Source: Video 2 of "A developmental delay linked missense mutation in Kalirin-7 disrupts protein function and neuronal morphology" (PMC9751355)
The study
The authors overexpress wild-type human Kalirin-7, an activator of the small GTPase Rac1, or a variant (E1577K) found in a patient with developmental delay, in cultured rat cortical neurons, and compare neuron shape, NMDA receptors and spine calcium with controls.

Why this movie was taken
It is the wild-type Kalirin-7 example in a set of three (mCherry control, Kalirin-7, E1577K). A live neuron carries mCherry as a cell fill (red, a reference image for finding dendrites and spines) and the calcium sensor GCaMP6 (green). Green is a Z-scored signal: each frame's difference from the average over time, divided by the standard deviation, so it shows change rather than raw brightness. The bath lacks magnesium and contains NBQX and TTX, to block AMPA receptors and sodium channels and isolate calcium entry through NMDA receptors. Confocal, 63x, acquired at 10 frames per second; the printed clock runs 00:00 to 00:23, apparently min:s. Single panel, no scale bar visible.

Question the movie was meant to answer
In a neuron overexpressing Kalirin-7, where and when does the calcium signal change, and how large and long are the changes?

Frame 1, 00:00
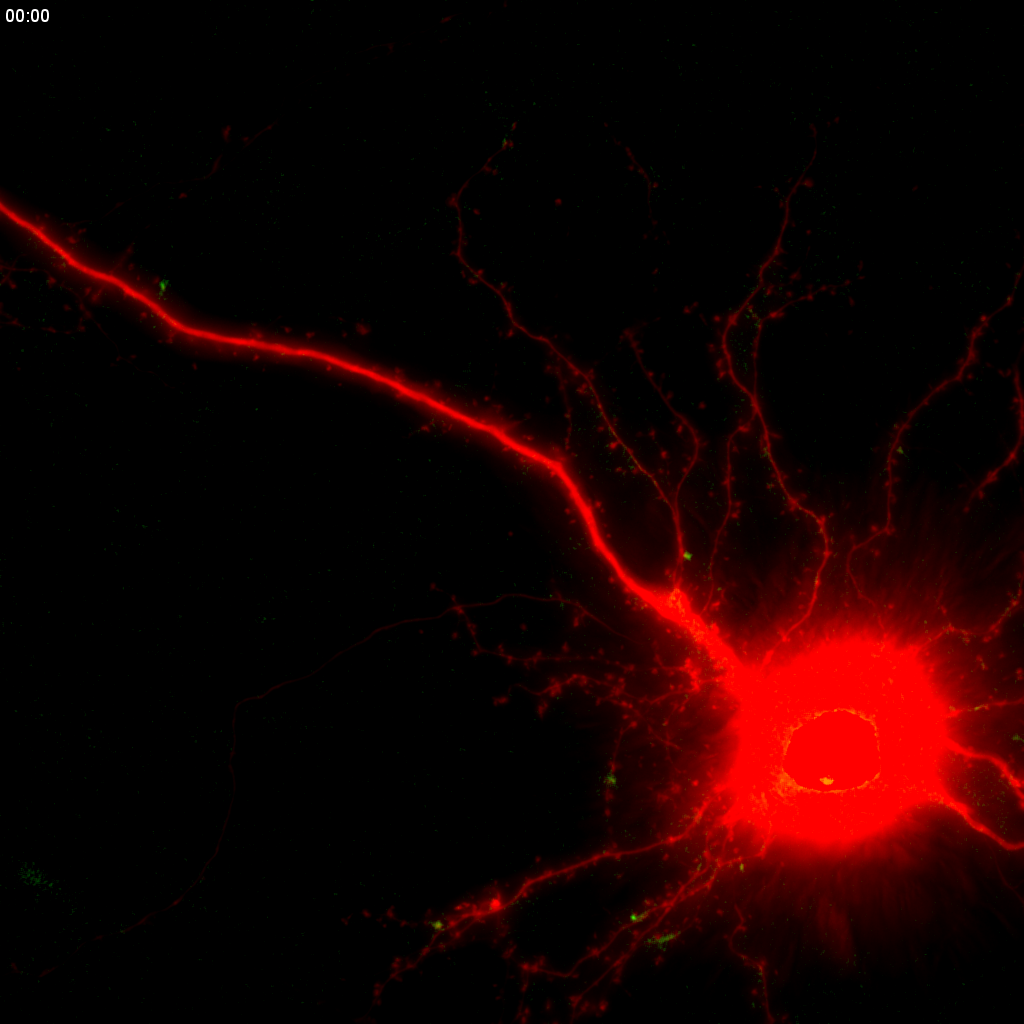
This is probably a pyramidal-type cortical neuron: one thick, apical-like dendrite leaves the soma, and thinner dendrites carry many small protrusions, most of them likely spines that receive excitatory synapses. A very fine, nearly smooth process may be its axon. The mCherry fill outlines this anatomy.

At a spine, released glutamate normally opens AMPA receptors, and the resulting depolarization relieves the magnesium block of NMDA receptors, letting calcium in. Here TTX prevents sodium spikes and NBQX silences AMPA receptors, but without magnesium, NMDA receptors can conduct at rest. Spontaneous release of single vesicles should therefore produce calcium entry at individual synapses, which the narrow spine neck can help confine. Kalirin-7 is known to activate Rac1, remodel spine actin and interact with NMDA receptors containing GluN2B [PMC5442696], so its excess could change the number, size or duration of these events.

At this moment the neuron is mostly near its own average calcium, with no cell-wide rise. GCaMP6 is above average only in scattered small patches, including one beside a thin dendrite near the apical trunk and several along the basal dendrites, consistent with independent synaptic events. One frame cannot show whether they are rising or decaying. A speckled rim encloses an oval of the soma, probably around the nucleus, that gives no signal at all. The sensor's image is probably saturated there, which would make the rim the edge of an unreadable zone rather than perinuclear calcium.

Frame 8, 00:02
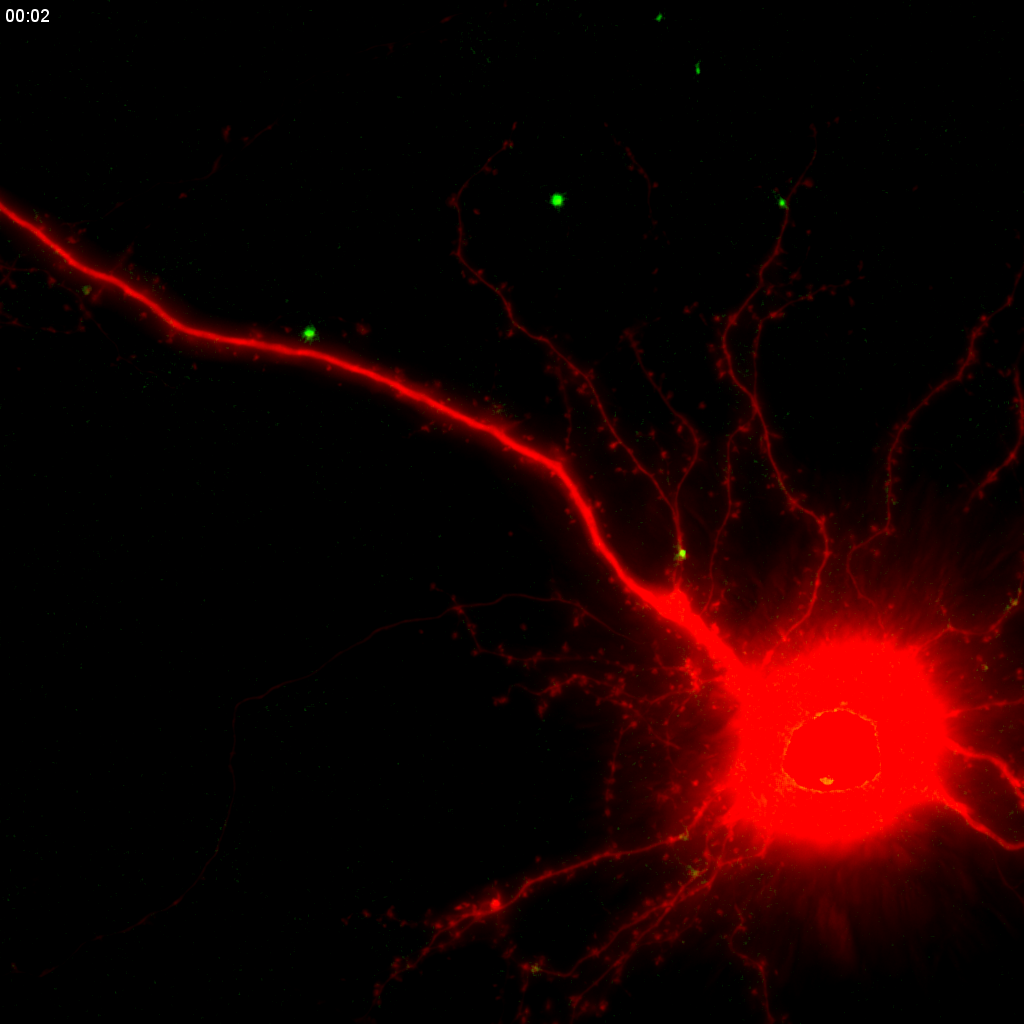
Individual synaptic sites are now taking up calcium in brief, separate events, while the soma and dendritic trunk show no shared rise. Most patches seen at the start have faded within two seconds, and new ones have appeared elsewhere, including two small spots over the soma that came and went. On a thin dendrite, GCaMP6 rose along a short stretch near a branch and then weakened, so some calcium, or calcium-bound sensor, probably reached the shaft.

The strongest signals have just risen abruptly: one at a probable spine beside the apical trunk, another at a small mCherry-filled spot whose parent dendrite is not visible, and smaller ones on thin dendrites. Their scattered positions fit spontaneous glutamate release opening NMDA receptors synapse by synapse, with spine necks limiting spread. Near-simultaneous onset could be chance. Because Z-scoring magnifies rises at quiet sites, brightness does not directly compare calcium amounts.

The rim around the silent somatic oval keeps its exact shape, which fits the edge of a saturated zone and not a calcium signal; calcium inside the oval cannot be judged. Kalirin-7's contribution cannot be judged without controls.

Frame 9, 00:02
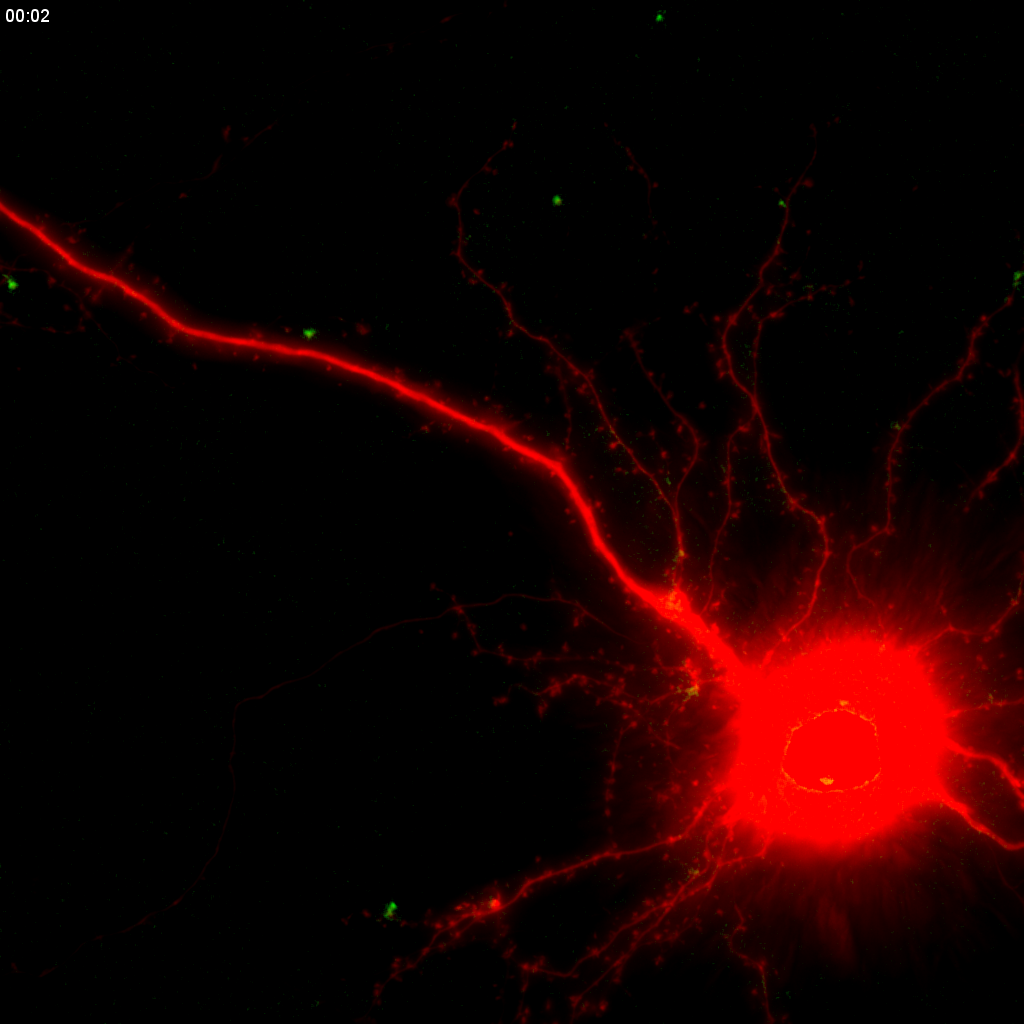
The synapses that had just filled with calcium are now emptying, while a different set switches on. Within the same clock second, GCaMP6 falls at the probable spine beside the apical trunk and at the isolated spot, and nearly vanishes from the site on the thin dendrite close to the trunk. The first two dim in place, with no visible spread into a neighbouring shaft, as expected if NMDA receptors close and calcium is then buffered and pumped out locally. The sensor's own unbinding probably slows this apparent decay.

New signals appear near a basal dendrite, beside the distal apical trunk, on a distant thin dendrite and among protrusions near the soma. This staggered turnover favours independent vesicle release over a shared trigger. Weak speckling also appears at the base of the apical trunk, near the fading site; spread of calcium, a separate event or slight movement could explain it. The soma still shows no general rise.

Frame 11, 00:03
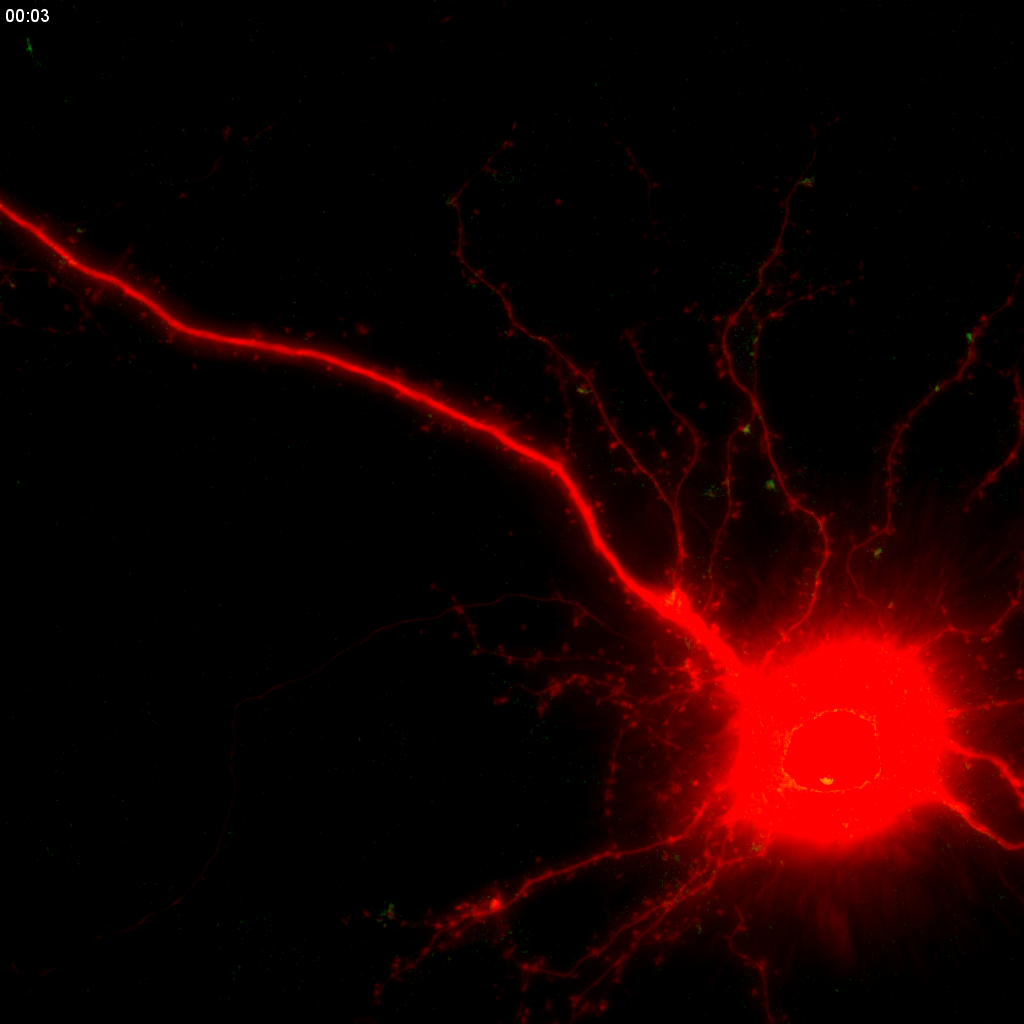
Calcium is clearing from the last set of synapses while weaker, separate entries begin elsewhere, so the neuron's input stays local. The isolated spot and the probable spine beside the apical trunk have lost their GCaMP6 signal. The mCherry picture is a single still image, so it marks where these sites are but cannot show whether their structure changed. The site near the basal dendrite started later: it held its signal, slightly broadened, then fell to faint speckle, while the neighbouring shaft stayed quiet. A site by a thin dendrite near the soma switched on and largely faded within this interval. Such brief lifetimes fit NMDA receptor closure followed by local buffering and extrusion.

On one thin dendrite, a proximal site went quiet as two farther out lit up. With no signal filling the shaft between them, separate vesicle releases seem likelier than a travelling wave, though these few frames cannot exclude one.

The speckling at the apical base has weakened but outlasted the nearby spine event, making simple spread from that event less likely.

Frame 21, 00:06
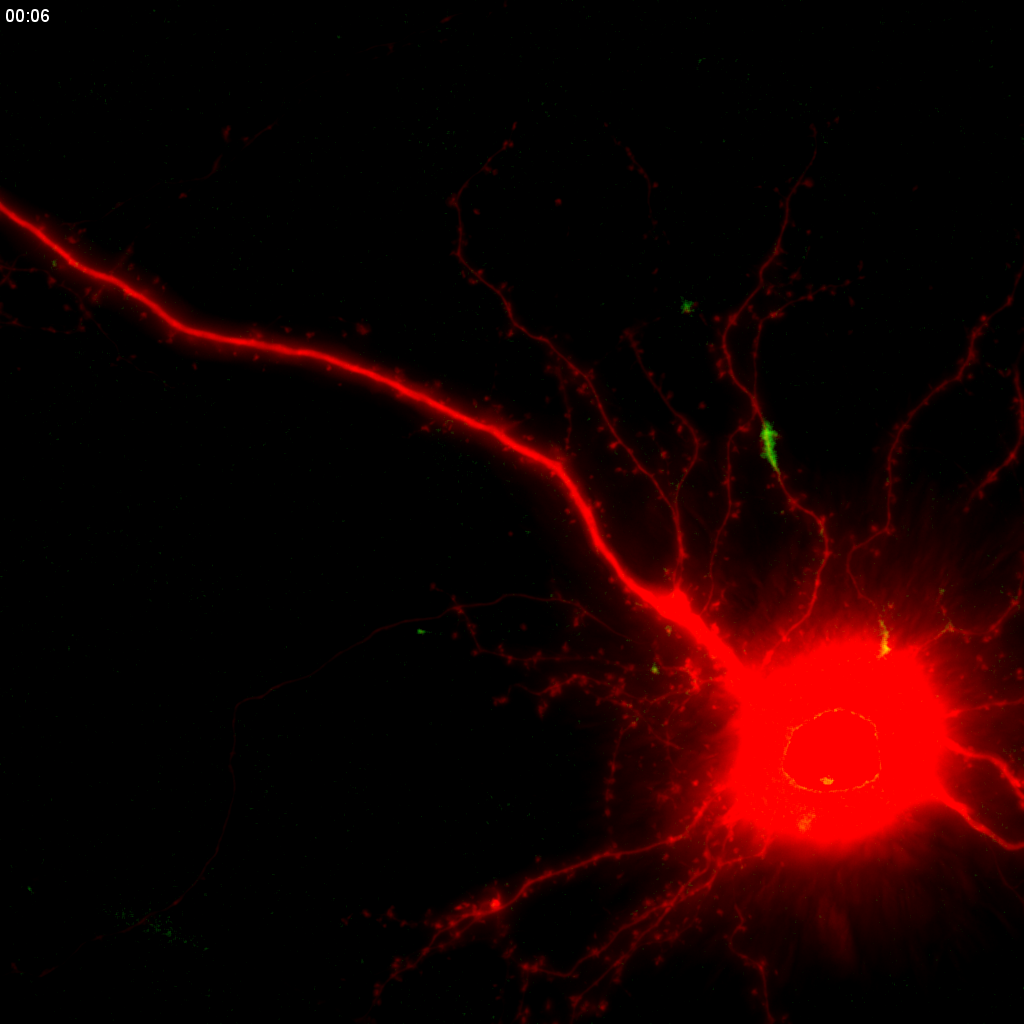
Calcium is now entering, or being released, strongly enough to fill short lengths of dendritic shaft, not only single synapses. At 00:05 a basal dendrite lit up at one compact patch. Within 0.3 s GCaMP6 reached along the neighbouring curved shaft, probably toward the soma, while its peak fell, and little remained 0.3 s later. Widening with a falling peak fits calcium, or calcium-bound sensor, diffusing from a brief entry.

A stretch where a thin dendrite meets the soma also lit at 00:05 and is now shrinking. On a branched thin dendrite, a length just beyond the branch point flashed at 00:05; by 00:06 it is dark, and the shaft on the soma side of the junction has filled along with its edges, probably including neighbouring spines. The junction stays dark and the second stretch had already flickered faintly, so a separate entry seems likelier than flow, though short-range spread is possible.

So spine necks do not confine every event. Calcium may escape from a strongly activated spine, enter through shaft receptors or several nearby synapses, or be amplified by internal stores; the movie cannot separate these. The apical-base speckling has cleared. The soma still shows no general rise.

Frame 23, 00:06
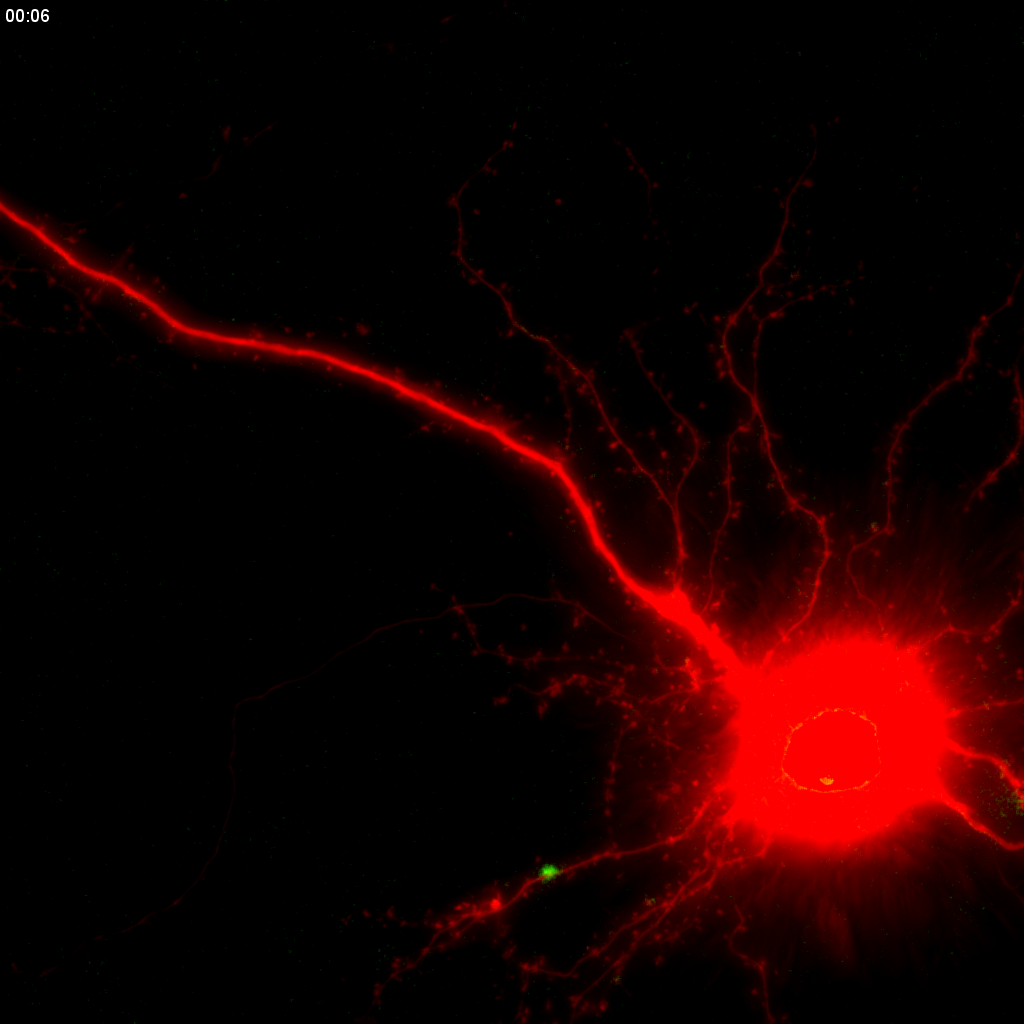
The dendrite is clearing its shaft calcium within a second, while a strong new entry begins on a different branch. On the soma side of the branch point, GCaMP6 dims along the same short stretch, then disappears, without reaching farther along the shaft in either direction. This fits local buffering and extrusion by pumps and exchangers, and argues against a regenerative wave, though one could be missed between frames. The stretch where a thin dendrite meets the soma cleared even sooner.

Near the apical base, a small site among the protrusions switched on and faded within the same second, like the earlier synaptic events. A basal dendrite then lit up abruptly at one compact site, either a spine lying over the shaft or the shaft itself. Its neighbouring shaft stays quiet, so vesicle release onto local NMDA receptors is the likely cause. Shaft-filling events therefore punctuate the mostly point-like entries rather than replacing them. The soma still shows no general rise.

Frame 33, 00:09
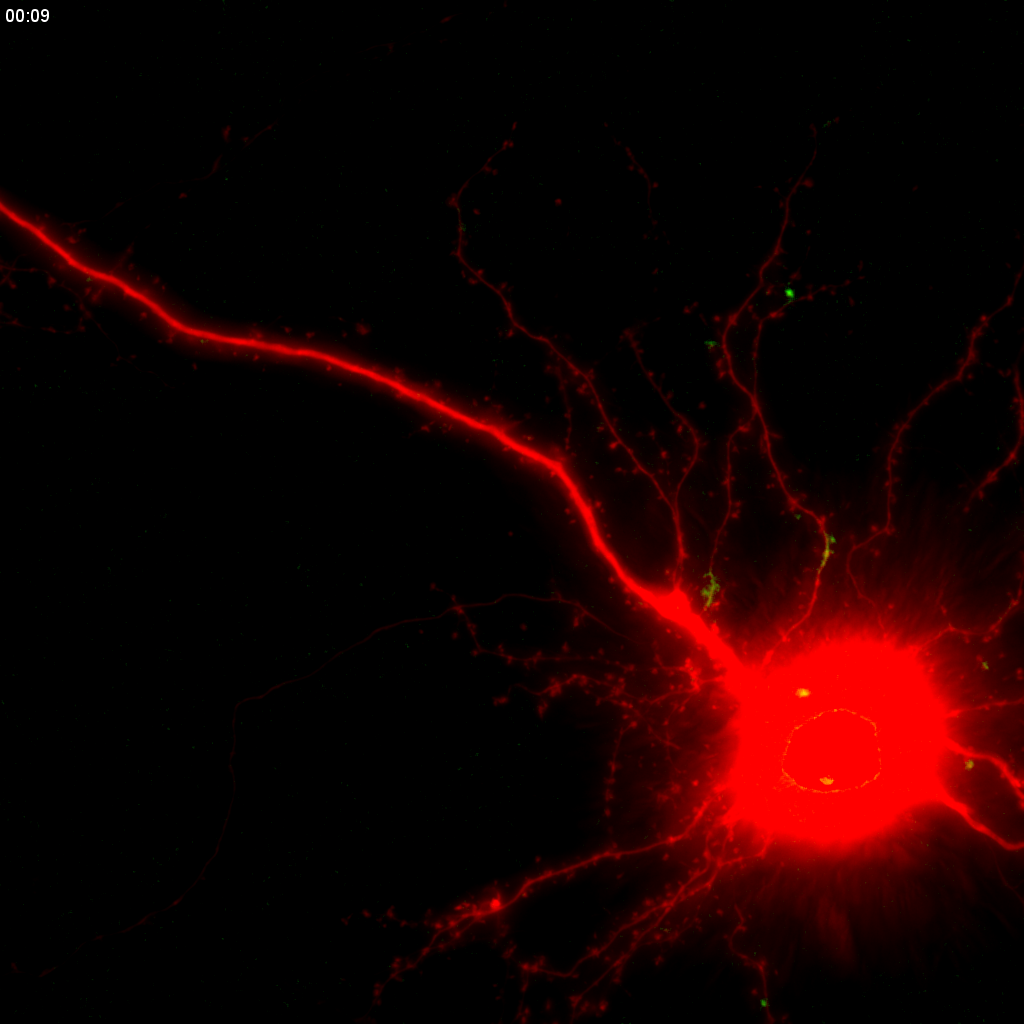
The neuron keeps receiving brief, scattered calcium entries, and one dendritic segment now holds calcium longer than most single sites. The compact basal site had cleared by 00:07. A small probable spine among the protrusions near the soma then brightened and emptied by 00:08, as did a short shaft stretch on a basal dendrite. At 00:07 a longer shaft stretch on a thin branch filled abruptly, thinned 0.3 s later and was gone.

At 00:08, GCaMP6 rose at a compact site near the base of a thin dendrite beside the apical trunk, and within 0.3 s it filled an irregular, branched outline several times larger, probably shaft and neighbouring spines. It stayed strong into 00:09 and is now fading in place after more than a second. The source must have kept supplying calcium while it widened, so prolonged NMDA receptor opening, several releases or internal stores may have extended it. A weaker signal on a neighbouring dendrite's shaft overlaps in time, but the dark gap between them argues against spread.

Another shaft, on the side of the soma away from the apical trunk, lit for a single 0.3 s step at 00:09. New compact sites include a distal spine and one over the soma, where weak speckling appeared at 00:07. That could be a synapse on the soma or an overlying dendrite. The soma as a whole still does not respond.

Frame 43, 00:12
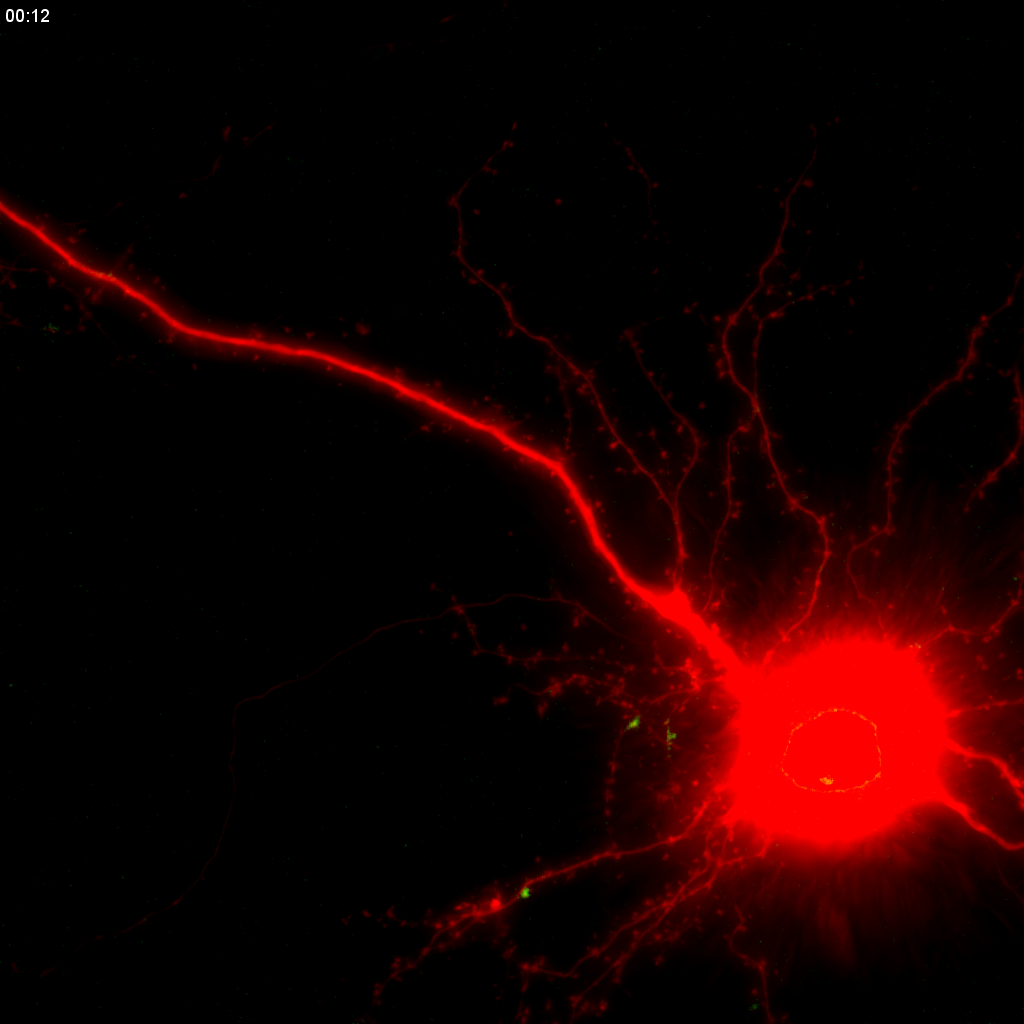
The neuron again lets calcium fill a stretch of dendritic shaft, and this time the same branch junction is loaded twice. At 00:11 GCaMP6 filled the junction on the branched thin dendrite and part of one side branch, then nearly vanished within 0.3 s. At 00:12 it returned at the junction and now ran into the shaft just toward the soma, then cleared within that same second. The dip between them makes two entries likelier than one prolonged one. A junction can collect calcium from synapses on both branches, so near-coincident releases or local store release are plausible causes.

The longer-lasting segment beside the apical trunk went quiet before 00:10, when a weak, diffuse patch appeared briefly just beside it. The compact site over the soma also cleared, which supports a local transient. One basal site stayed active from 00:10 into 00:11, so lifetimes vary between synapses.

At 00:12 the compact basal site that had lit at 00:06 lit again in the same place, then faded as a smaller site slightly farther from the soma switched on. Neighbouring releases seem likelier than spread, but short-range spread remains possible. New entries also appear among protrusions near the soma, which itself shows no general rise.

